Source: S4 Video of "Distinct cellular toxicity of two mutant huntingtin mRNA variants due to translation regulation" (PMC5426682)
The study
The HTT gene makes two mRNAs that encode the same protein but carry a short or a long 3′ untranslated region (3′UTR). The authors express the HTT exon 1 fragment, with a normal (23) or expanded (145) glutamine tract, from mRNAs with either 3′UTR in cultured cells and compare them.

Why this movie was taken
It is one of four matching movies (23 or 145 glutamines, short or long 3′UTR). Here HEK293 cells carry pExon1Q145-Kaede-A*B: the 145-glutamine fragment fused to Kaede, with the long 3′UTR (first polyadenylation site mutated so that only the long form is made). Kaede is green until violet/UV light converts it irreversibly to red. About 24 h after transfection, existing Kaede was converted with 405 nm light for 2 min; green then reports Kaede made afterwards. Single panel, green channel, confocal, 40x oil objective. The methods give one image every 10 min for 8 h, which fits the 49 frames. No clock or scale bar is printed.

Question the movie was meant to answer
How does green fluorescence in the cells behave over time after photoconversion, and how does this compare with the other constructs?

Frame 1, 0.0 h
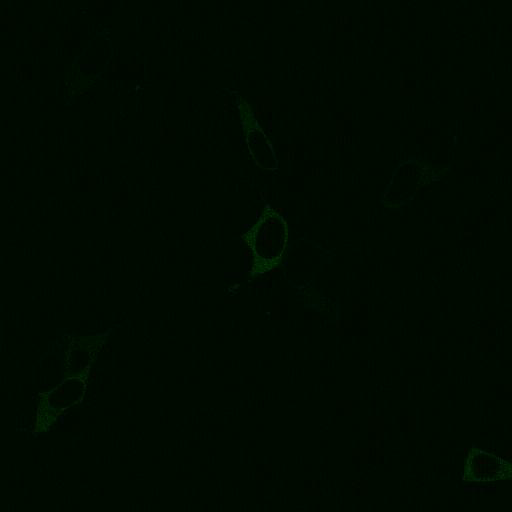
These HEK293 cells are making mutant huntingtin exon 1 (145 glutamines) fused to Kaede from transfected plasmid. The nucleus transcribes the plasmid, the mRNA is exported with the long 3′UTR, and cytoplasmic ribosomes translate it. The 3′UTR leaves the protein sequence unchanged, but it can bind microRNAs and RNA-binding proteins that set mRNA stability, location and translation rate. In other work, expanded exon 1 stays soluble until enough accumulates to nucleate compact inclusions, so the rate of supply could matter for aggregation.

Photoconversion has reset the clock: most existing Kaede should now be red and unseen in this channel. Any later rise in green should report new synthesis and chromophore maturation, minus degradation.

At this starting point the cells hold little green protein, barely visible without brightening. It is probably mostly unconverted Kaede, plus some that was made but had not matured. The protein fills the cytoplasm diffusely and outlines dark oval nuclei. Exclusion fits Kaede's tetrameric size and the nuclear export signal known in exon 1's N-terminus. No cell shows a compact inclusion in green, though converted aggregates would be invisible here. The roughly seven or eight visible cells differ in brightness, probably reflecting plasmid dose or uneven conversion.

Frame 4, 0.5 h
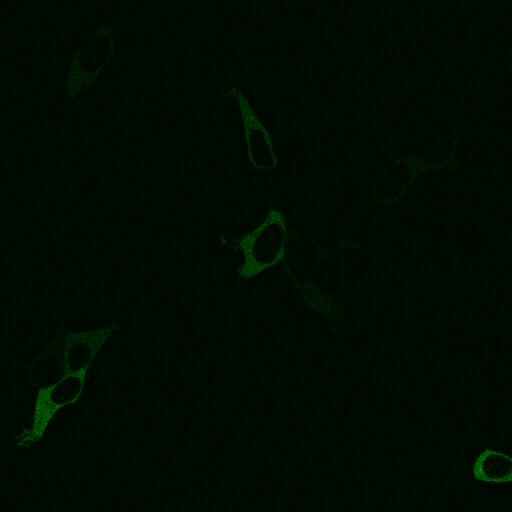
The cells are already refilling with green Kaede fusion, so the long-3′UTR mRNA is probably being translated. Signal climbs at each time point in nearly every expressing cell, and faint neighbours emerge beside the central cell and in the cluster. Focus drift is unlikely to brighten so many separate cells together while their nuclear outlines persist.

Much of this first rise probably comes from fusion protein translated before the flash: without a mature chromophore, it escaped conversion and is now maturing. Newly translated protein should sustain the rise as that pool runs down.

The rate differs among cells. The lower cell of the cluster and the cell at the field's edge gain strongly, while several others stay dim, consistent with different plasmid or mRNA loads. The added protein remains diffuse, fills the cytoplasm and spares the nucleus, with no compact inclusion visible. The cells also reshape their processes, including a ruffled tip on the bright cluster cell, so they remain active after the violet exposure.

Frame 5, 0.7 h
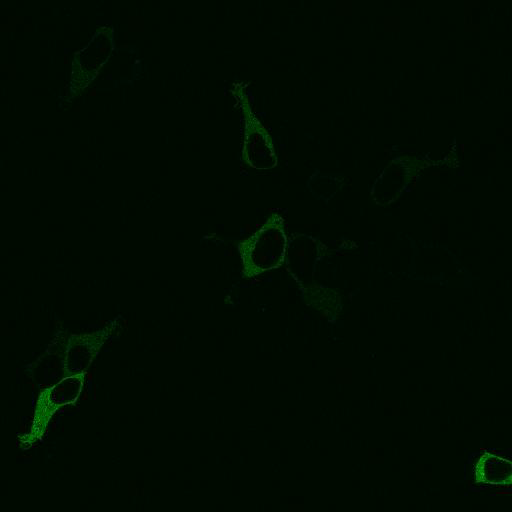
The cells continue to restock their cytoplasm with green fusion protein, but unevenly. The two fastest, the lower cell of the cluster and the edge cell, gain about a third in these ten minutes, while the central cell gains only about a tenth. Dim neighbours remain faint, so differences in expression persist. Late maturation of protein made before the flash and new translation could both contribute, and one short interval cannot separate them.

The cells also remodel their edges. The spindle-shaped cell spreads the tip of its process into a ruffled, branched end, and the central cell straightens its indented side. Faint patches beyond that cell are probably the ends of thin processes, with their shafts largely outside the optical section. Actin-driven protrusion and retraction probably produce these changes.

The fusion protein enters these extensions and remains excluded from nuclei. It forms no compact green inclusion, suggesting that the newly visible pool is still mostly soluble or finely dispersed.

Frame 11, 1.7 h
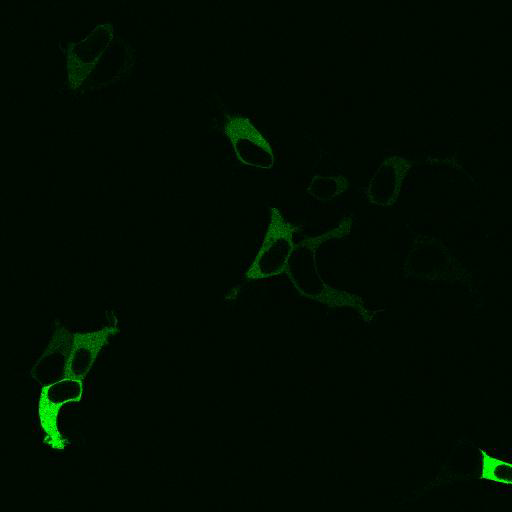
The expressing cells keep adding green fusion protein through this hour. The lower cluster cell and the cell at the field's edge more than double and make the largest absolute gains; the dimmer upper cluster cell roughly triples, and the central cell adds about half. The rise does not slow in the brightest cells until they near the display limit. As the pool made before the flash matures and runs down, this sustained rise increasingly favours ongoing translation of the long-3′UTR mRNA. Unequal mRNA load, and unequal leftover unconverted Kaede at the start, probably explain why cells gain by different factors.

The spindle-shaped cell pulls in its long process, mostly between 1.0 and 1.2 h, and gathers its cytoplasm beside the nucleus; thicker cytoplasm may exaggerate its gain. The central cell meanwhile extends a new process. The dim patches beside it now appear to belong largely to one cell with two processes.

The protein remains diffuse and nuclear-excluded, without compact green inclusions. Small dark holes that come and go in the lower cluster cell are probably vacuoles excluding it.

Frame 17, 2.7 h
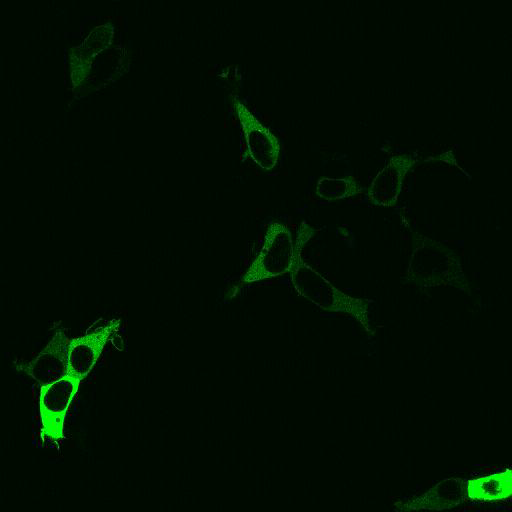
The cells keep building up green fusion protein almost three hours after conversion. With leftover maturation probably contributing less by now, this favours continued translation of the long-3′UTR mRNA. The upper cluster cell and its dim neighbour both roughly double, and the dim pair beyond the central cell nearly doubles too. The central cell rises by only about a quarter, so supply still differs between cells. The lower cluster cell and the edge cell now clip the display, so their further accumulation cannot be measured.

The spindle-shaped cell re-extends its process from about 2.0 h, with a ruffling tip, so its earlier retraction was reversible. The central cell's two-armed neighbour withdraws one arm, leaving a patch that is probably a still-attached tip. The lower cluster cell fills out its crescent shape.

No compact inclusion is evident, although clipping could hide one in the brightest cells. The edge cell moves further into view beside a faint new neighbour, and its dark nuclear area turns small and ragged only at 2.7 h; a shifted optical section or early nuclear envelope breakdown could explain this.

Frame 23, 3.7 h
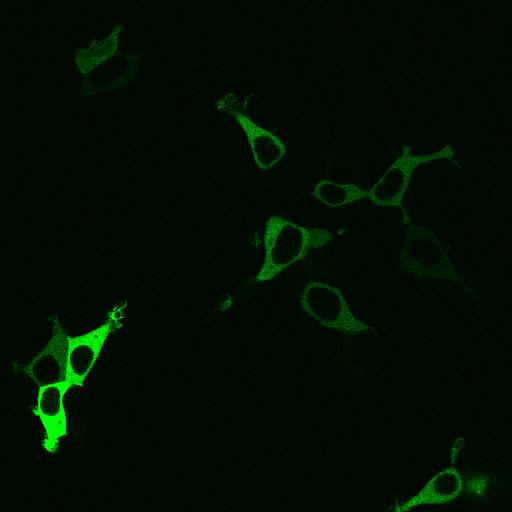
The cells go on stocking green fusion protein, and dimmer ones gain most in proportion: the dim pair beyond the central cell rises by about half, the edge cell's neighbour more than doubles, and the upper cluster cell approaches the display limit. The central cell shows no clear gain as it reshapes. This gradual rise across separate cells fits continued translation of the long-3′UTR mRNA. The edge cell's neighbour also sends up a process, and thicker cytoplasm in the section may add to its gain.

The edge cell disappears abruptly. Its dark nucleus is a clear oval again at 3.2 h, which argues against my suggested nuclear envelope breakdown. It narrows by 3.3 h, and only a dim, blurred patch remains from 3.5 h. It may have detached, moved out of the section or ruptured; mutant HTT toxicity is possible but unproven.

The lower central neighbour pulls away, leaving one presumed arm against the central cell; that arm may belong to the central cell. In the outlying pair beyond the spindle-shaped cell, the brighter cell's nuclear area fills in, probably because the section now grazes cytoplasm over its nucleus. No persistent compact inclusion appears.

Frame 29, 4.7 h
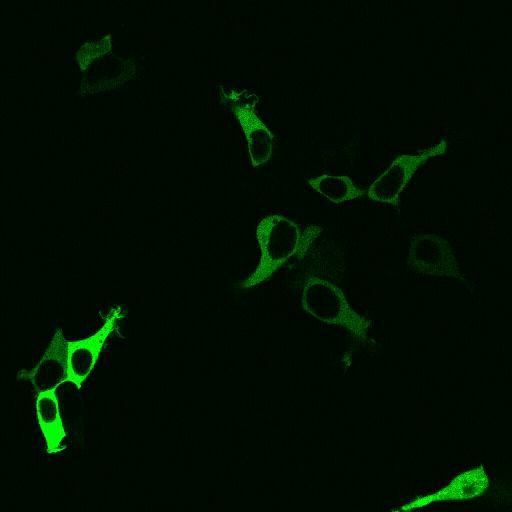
The cells keep gaining green fusion protein: over this hour the central cell, spindle-shaped cell and dim pair rise by roughly a fifth to a third, and the lower central neighbour by less. Synthesis therefore still seems to outpace loss; the clipped cluster pair can no longer report it. The protein remains largely nuclear-excluded, without a persistent compact inclusion.

The blurred remnant at the field's edge returns as a bright, rounded body at 4.0–4.2 h, so the edge cell probably rounded up out of focus rather than emptying. By 4.3 h that body is gone and its neighbour reaches into its place. The neighbour, already brightening steadily, jumps by about a fifth in those ten minutes, and its nuclear outline fades by 4.5 h. Continued synthesis probably accounts for much of its rise; overlap, thickening or possibly fusion could explain the jump.

Elsewhere, motility dominates. The central cell ruffles along one side, then smooths by 4.3 h. The upper cluster cell throws out transient side ruffles, and an arched gap opens between it and the lower cell. The lower central neighbour extends a ruffled process, probably actin-driven.

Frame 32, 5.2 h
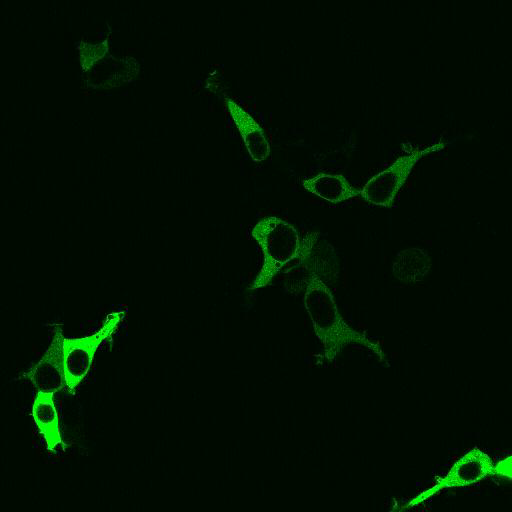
The cells make small gains in green fusion protein this half hour, about 4–14% in the central cell, its lower neighbour, the spindle-shaped cell, the dim pair and the cluster's dim partner. Synthesis therefore still seems to exceed loss, though single cells change too little for shape and focus to be ignored, and the clipped cluster pair cannot tell us.

The dim cell right of centre rounds up. Its tail persists at 4.8 h, shrinks to a bead by 5.0 h and is gone by 5.2 h, leaving a disc without a dark nucleus. Mitotic entry with nuclear envelope breakdown would fit, as would detachment or a section above the nucleus; no division is visible.

The edge cell's neighbour shows a clear nucleus again from 4.8 h as a much brighter body re-enters beside it, making my suggested fusion unlikely.

The lower central neighbour stretches into a forked shape, joining its outlying ruffled patch to its body by 5.2 h. The spindle-shaped cell narrows, leaving a faint tip. No persistent compact inclusion appears.

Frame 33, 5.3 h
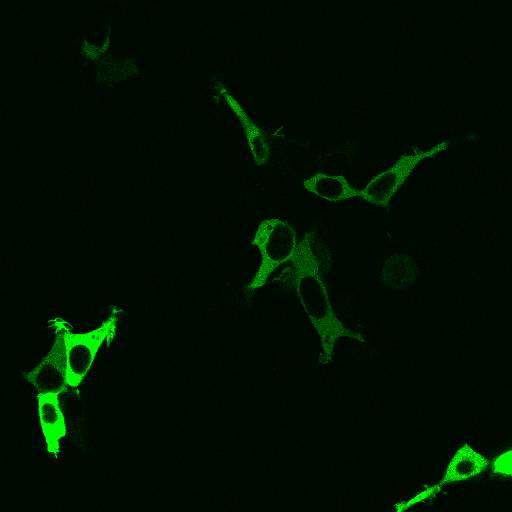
The cells show no consistent gain in green fusion protein over these ten minutes. In the outlying pair beyond the spindle-shaped cell, the brighter cell shrinks to a narrow crescent and its dimmer partner loses its nuclear outline without dimming. Those cells have probably shifted relative to the optical section, since protein turnover should neither remove a cell body nor blur a nucleus this fast. Synthesis could be continuing underneath.

Edge remodelling dominates. The upper cluster cell shortens its long process and frays it into fine ruffles. Bright ruffles also appear at its opposite corner, beside its dim neighbour's tip; their brightness suggests they belong to the upper cell. The spindle-shaped cell thins around a narrower nucleus and extends its process toward the earlier faint tip.

The lower central neighbour shifts toward the central cell and pulls in its forked end. Its body now runs continuously into the disputed arm, favouring that cell as the arm's owner. The rounded cell stays round and undivided, leaving mitosis or detachment open. No compact inclusion appears.

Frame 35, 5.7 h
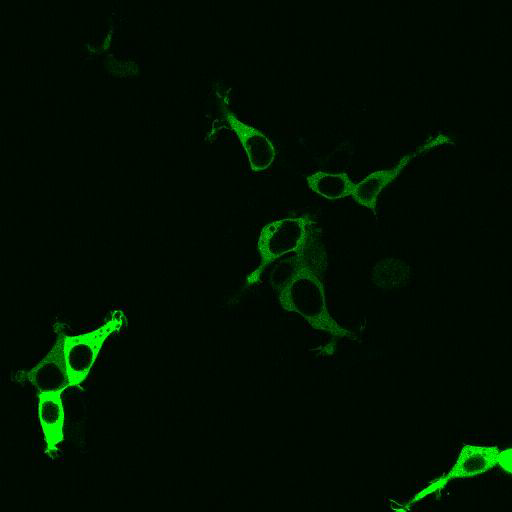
The cells again show no uniform gain in green fusion protein. Accumulation is probably slowing, but changing cell shape could mask a modest rise: the lower central neighbour holds about steady as it broadens, while the spindle-shaped cell looks brighter as it shortens and thickens. The spindle-shaped cell's nucleus widens in section, mostly after 5.5 h, and its process splits into two frayed tips, probably as traction relaxes and actin reorganises. In the outlying pair beyond it, the brighter cell dwindles to a thin remnant, so it has probably left the section.

The upper cluster cell reaches over its dim neighbour at 5.5 h, then withdraws by 5.7 h, confirming that the bright ruffles there were its own. The edge cell and its neighbour come into contact.

The lower central neighbour draws back from the disputed arm, exposing faint patches on either side, one surrounding a dark oval. These are probably weakly expressing cells, so the arm may have been partly overlap. The rounded cell remains undivided. Fusion protein stays mostly cytoplasmic, without a clear compact inclusion, though the brightest cells still clip.

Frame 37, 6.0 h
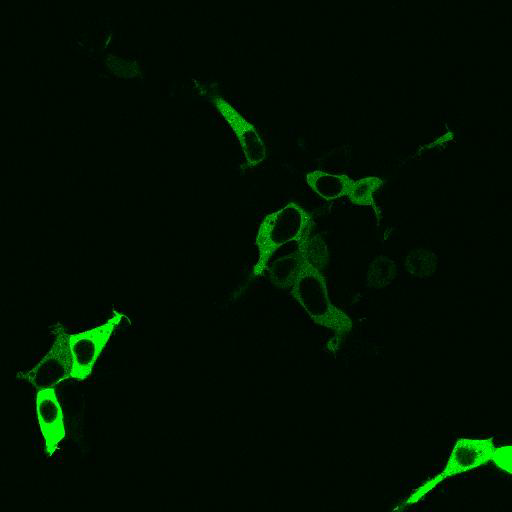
The rounded cell has divided, which settles the earlier question in favour of mitosis over detachment. It is a single disc at 5.7 h, two smaller adjacent discs by 5.8 h, and the pair moves slightly further apart by 6.0 h. Small dark centres now appear in both daughters, probably re-forming nuclei or compact chromatin excluding the fusion protein. The two are similarly dim, so cytokinesis seems to have shared the soluble protein roughly evenly. At least this weakly expressing cell can therefore complete division despite mutant HTT and the violet exposure.

Elsewhere, green protein shows no uniform gain; the spindle-shaped cell's brighter process probably reflects thicker cytoplasm as it re-extends. The right-hand cell of the dim pair loses the visible shaft of its long process by 5.8 h, leaving a tip that may remain tethered by a thin strand. A faint nucleus in the second patch beside the lower central neighbour supports separate weakly expressing cells there. No persistent compact inclusion appears.

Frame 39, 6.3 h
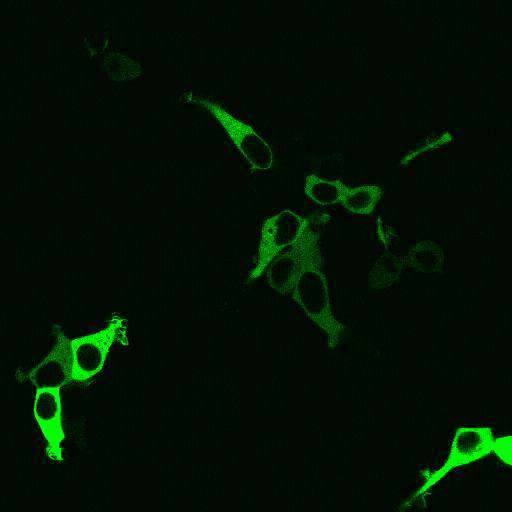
The two daughters are leaving mitosis and re-entering interphase. They lose their round shape by 6.2 h, and by 6.3 h the right one shows a broad, dark oval nucleus, the left a smaller one. This fits re-formed nuclear envelopes and cytoplasmic fusion protein kept out as nuclei expand. They now meet at a narrow junction, either a residual intercellular bridge or renewed contact as they spread.

Fusion protein shows no uniform gain, so synthesis may still be near balance with loss. Several other nuclei also widen in section, so a small focus shift may mask modest changes.

The right-hand cell of the dim pair loses its lower process by 6.2 h, leaving a branched strip beside one daughter, probably tethered out of section. The lower central neighbour retracts its ruffled end by 6.3 h, while the spindle-shaped cell re-extends and both bright cluster cells ruffle. A tiny ring-like spot lies beside the nucleus of the edge cell's neighbour; it could be vesicular and is not a convincing inclusion.

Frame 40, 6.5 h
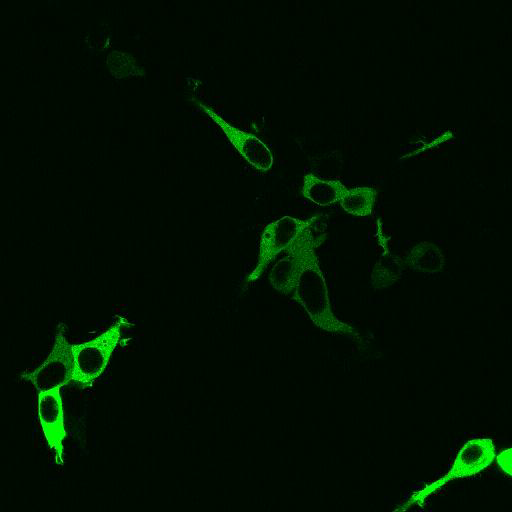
The upper cluster cell starts to lose diffuse green fusion protein. Near the display limit for hours, it drops by about a sixth in these ten minutes while its nucleus stays sharply outlined and its dim partner changes little. A focus shift across the field is therefore unlikely; local thinning, faster loss, or protein moving into an aggregate not yet visible could explain it. Elsewhere cells show no uniform gain.

The lower central neighbour replaces its blunt end with a longer process and a faint, fan-like tip. This is probably actin-driven spreading into a thin lamella that holds little cytoplasm, and therefore little fusion protein. The edge cell's neighbour rounds its blocky body, and a narrow gap opens where it touched the edge cell, so that contact was loose and reversible. The central cell now runs into a pointed arm of matching brightness, favouring it as owner of at least part of the disputed arm. The lower cluster cell draws its ruffled end into spikes.

The daughters remain in contact, with the left nucleus clearer. A tiny ring-like spot beside the central cell's nucleus persists; it could be vesicular, and no clear compact inclusion is visible.

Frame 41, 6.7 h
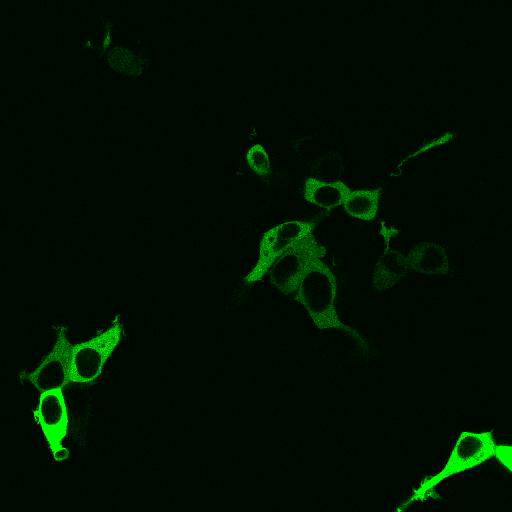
The upper cluster cell keeps losing diffuse fusion protein, by about another sixth, while its nucleus stays crisp and its dim partner holds its level. Two equal steps make a chance change of focus less likely, although thinning remains possible; no compact focus is visible yet.

The spindle-shaped cell abruptly withdraws its long process and contracts into a small oval, probably by releasing its front adhesions and pulling in the actomyosin cortex. It keeps a dark, though smaller, nuclear area, so its envelope seems intact. Its small profile suggests that the cell has also lifted partly out of the optical section. Its earlier retraction reversed, so this need not be toxicity.

The daughters keep spreading after division: both flatten, the left nucleus becomes clearer and the right cell gains angular corners, while a narrow junction still joins them. The lower central neighbour thins its process to a curved tail. The edge cell and its neighbour touch again, and the lower cluster cell's tip curls into a ring, either a bleb or a folded ruffle.

Several small dark holes now lie beside the central cell's nucleus, favouring vacuoles over an inclusion. Other cells show no uniform gain in green protein.

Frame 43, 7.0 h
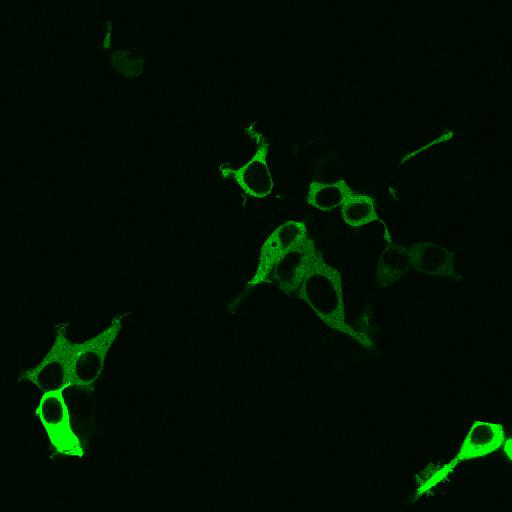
The upper cluster cell goes on losing diffuse green fusion protein, by about two-fifths over these 20 minutes, and by 7.0 h it matches its dim neighbour so closely that little boundary shows. The loss runs smoothly on from 6.5 h and the neighbour does not brighten, which argues against fusion or a sudden focus shift; slower synthesis alone could not act this fast. A tiny bright spot appears at the edge of its sharply outlined nucleus at 7.0 h. Expanded exon 1 can gather rapidly into one perinuclear inclusion (PMC4785097), so early aggregation is plausible, though thinning or leakage remains possible. Elsewhere, cells show no uniform gain.

The spindle-shaped cell re-spreads: its nucleus widens by 6.8 h, then two branched, ruffled processes emerge, so its contraction was reversible. The lower cluster cell unfolds its ring-like tip into a broad end, favouring a folded ruffle over a bleb. The right-hand cell of the dim pair shows a thin strand to its outlying strip, supporting a tether. The daughters stay in contact as the right one extends a short process, and the edge cell's neighbour shortens its fringed process.

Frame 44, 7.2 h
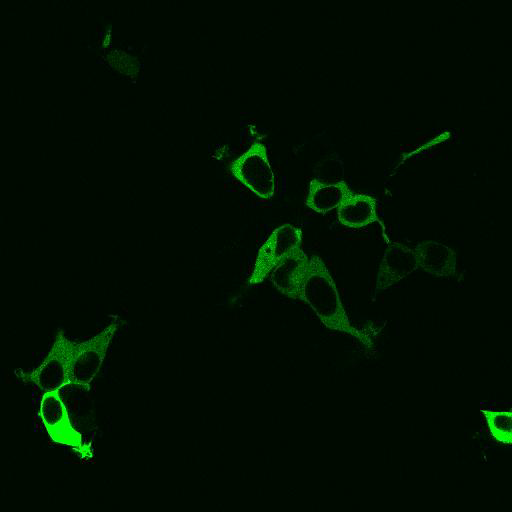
The edge cell's neighbour pulls in its long, fringed process within ten minutes, and its body recoils toward the field's edge with its nuclear outline intact. Release of the front adhesions under actomyosin tension would explain this; faint specks left behind are probably membrane remnants or retraction fibres. The edge cell is no longer distinct, so it has probably moved out of view.

The spindle-shaped cell withdraws both new processes and broadens, leaving two ruffled tips apparently detached but probably tethered out of section. The lower cluster cell gathers its broad end into a spiky tuft and extends a thin arm along the base of its neighbours. The left daughter tapers into a point as it spreads.

The upper cluster cell loses about another quarter of its diffuse protein, so the decline is sustained. Its tiny spot has faded to at most a faint trace at the nuclear edge; it may have moved out of the thin section, or it may never have been an aggregate, so the inclusion explanation stays open. Its dim partner holds steady, and other cells show no uniform gain.

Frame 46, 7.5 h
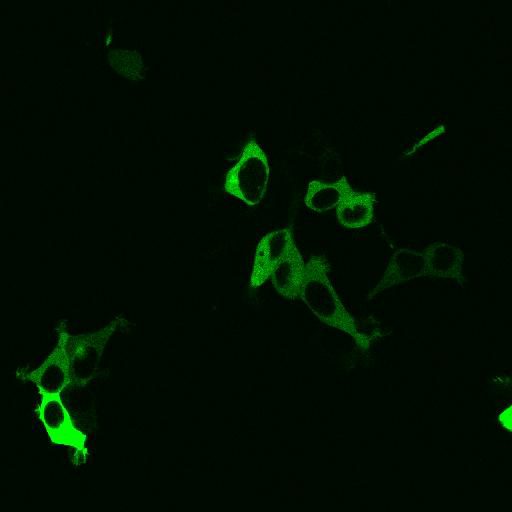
The cell on the right of the bright cluster's upper pair, whose diffuse protein has been falling since 6.5 h, now concentrates fusion protein beside its nucleus. A compact bright focus appears at 7.3 h and persists as a hazier patch at 7.5 h, while the surrounding cytoplasm halves again; its left-hand partner changes little. The focus lies close to the spot seen at 7.0 h. This favours the inclusion explanation: in other work, expanded exon 1 collects into a perinuclear inclusion within tens of minutes to two hours (PMC4785097). Its haze could mean it is moving through the optical section; a fold remains possible, so it is still a candidate.

Elsewhere, cells show no uniform gain in green protein. The lower cluster cell withdraws its thin arm by 7.3 h, and the spindle-shaped cell loses its two ruffled tips by 7.5 h. The right-hand cell of the dim pair retracts or thins its process, leaving faint beads. The daughters stay joined while the left one lengthens its pointed process. The edge cell's neighbour largely leaves view.

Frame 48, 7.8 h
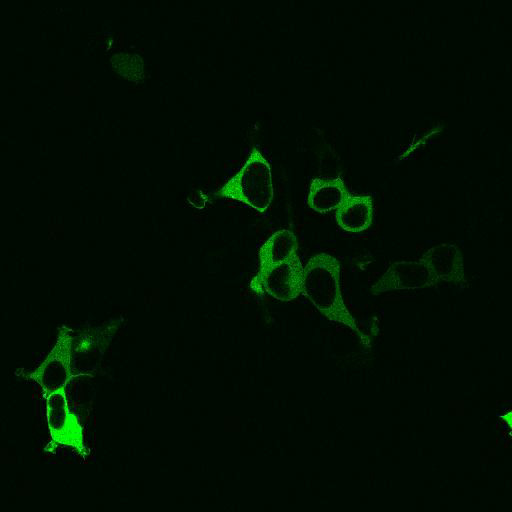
The right-hand cell of the bright cluster's upper pair is probably assembling an inclusion. Its juxtanuclear focus, hazy at 7.5 h, becomes compact and brighter by 7.7 h and stays at the same site at 7.8 h, while its surrounding cytoplasm keeps dimming. The left-hand partner keeps its diffuse signal, so a focus change across the whole field is a weaker explanation. In other work, expanded exon 1 gathers into a growing perinuclear inclusion in this way (PMC4785097), although local thinning or a fold could still contribute. Its early loss of diffuse signal probably reflected the same process.

The lower cluster cell may be starting to follow. Much of its cytoplasm slips just below the display limit by 7.8 h for the first time in hours, while a bulge beside its nucleus stays brightest. Its nucleus lengthens and acquires a waist, probably because the cell is deforming; its envelope still excludes the protein.

The spindle-shaped cell extends a process ending in a looped ruffle, and the lower central neighbour smooths its ruffled end by 7.7 h. The left daughter blunts its point while staying joined to its sister. Other cells show no uniform gain in green protein.

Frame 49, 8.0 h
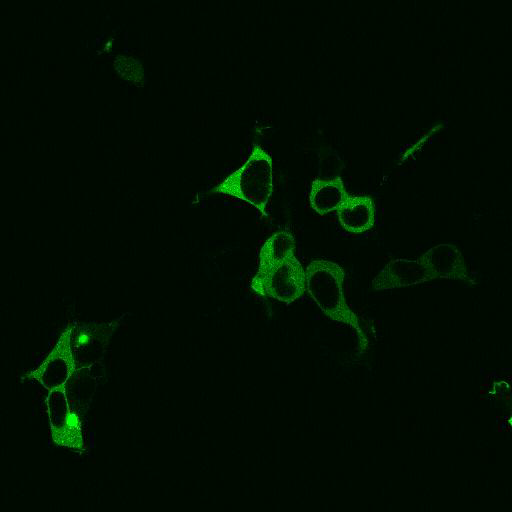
The lower cluster cell, among the richest in fusion protein, now appears to assemble an inclusion too. A compact bright body sits against its nucleus, at the bulge that stayed brightest at 7.8 h, while its cytoplasm loses about half its signal within ten minutes. Gathering plus depletion favours aggregation, as described for expanded exon 1 in other work, though clipping could have hidden an earlier focus and thinning could add to the dimming. Its nucleus loses its waist and still excludes the protein.

The upper right-hand cell's focus is now smaller, sharper and brighter at the same site, and less than a tenth of its diffuse signal at 6.3 h remains, strengthening the case for an inclusion. Its left-hand partner and the dimmer cells stay diffuse, which fits concentration-dependent nucleation; in yeast, mutant exon 1 needs a threshold cytoplasmic concentration to form inclusions (PMC8368079). Falling diffuse green here thus need not mean slower synthesis.

The spindle-shaped cell loses its looped ruffle, and the right daughter draws out a point. Overall, green rose steadily early, then more slowly after about five hours; the central cell flattened, while the dim pair, spindle-shaped cell and daughters still gained. Comparing the 3′UTRs needs the matching movies.

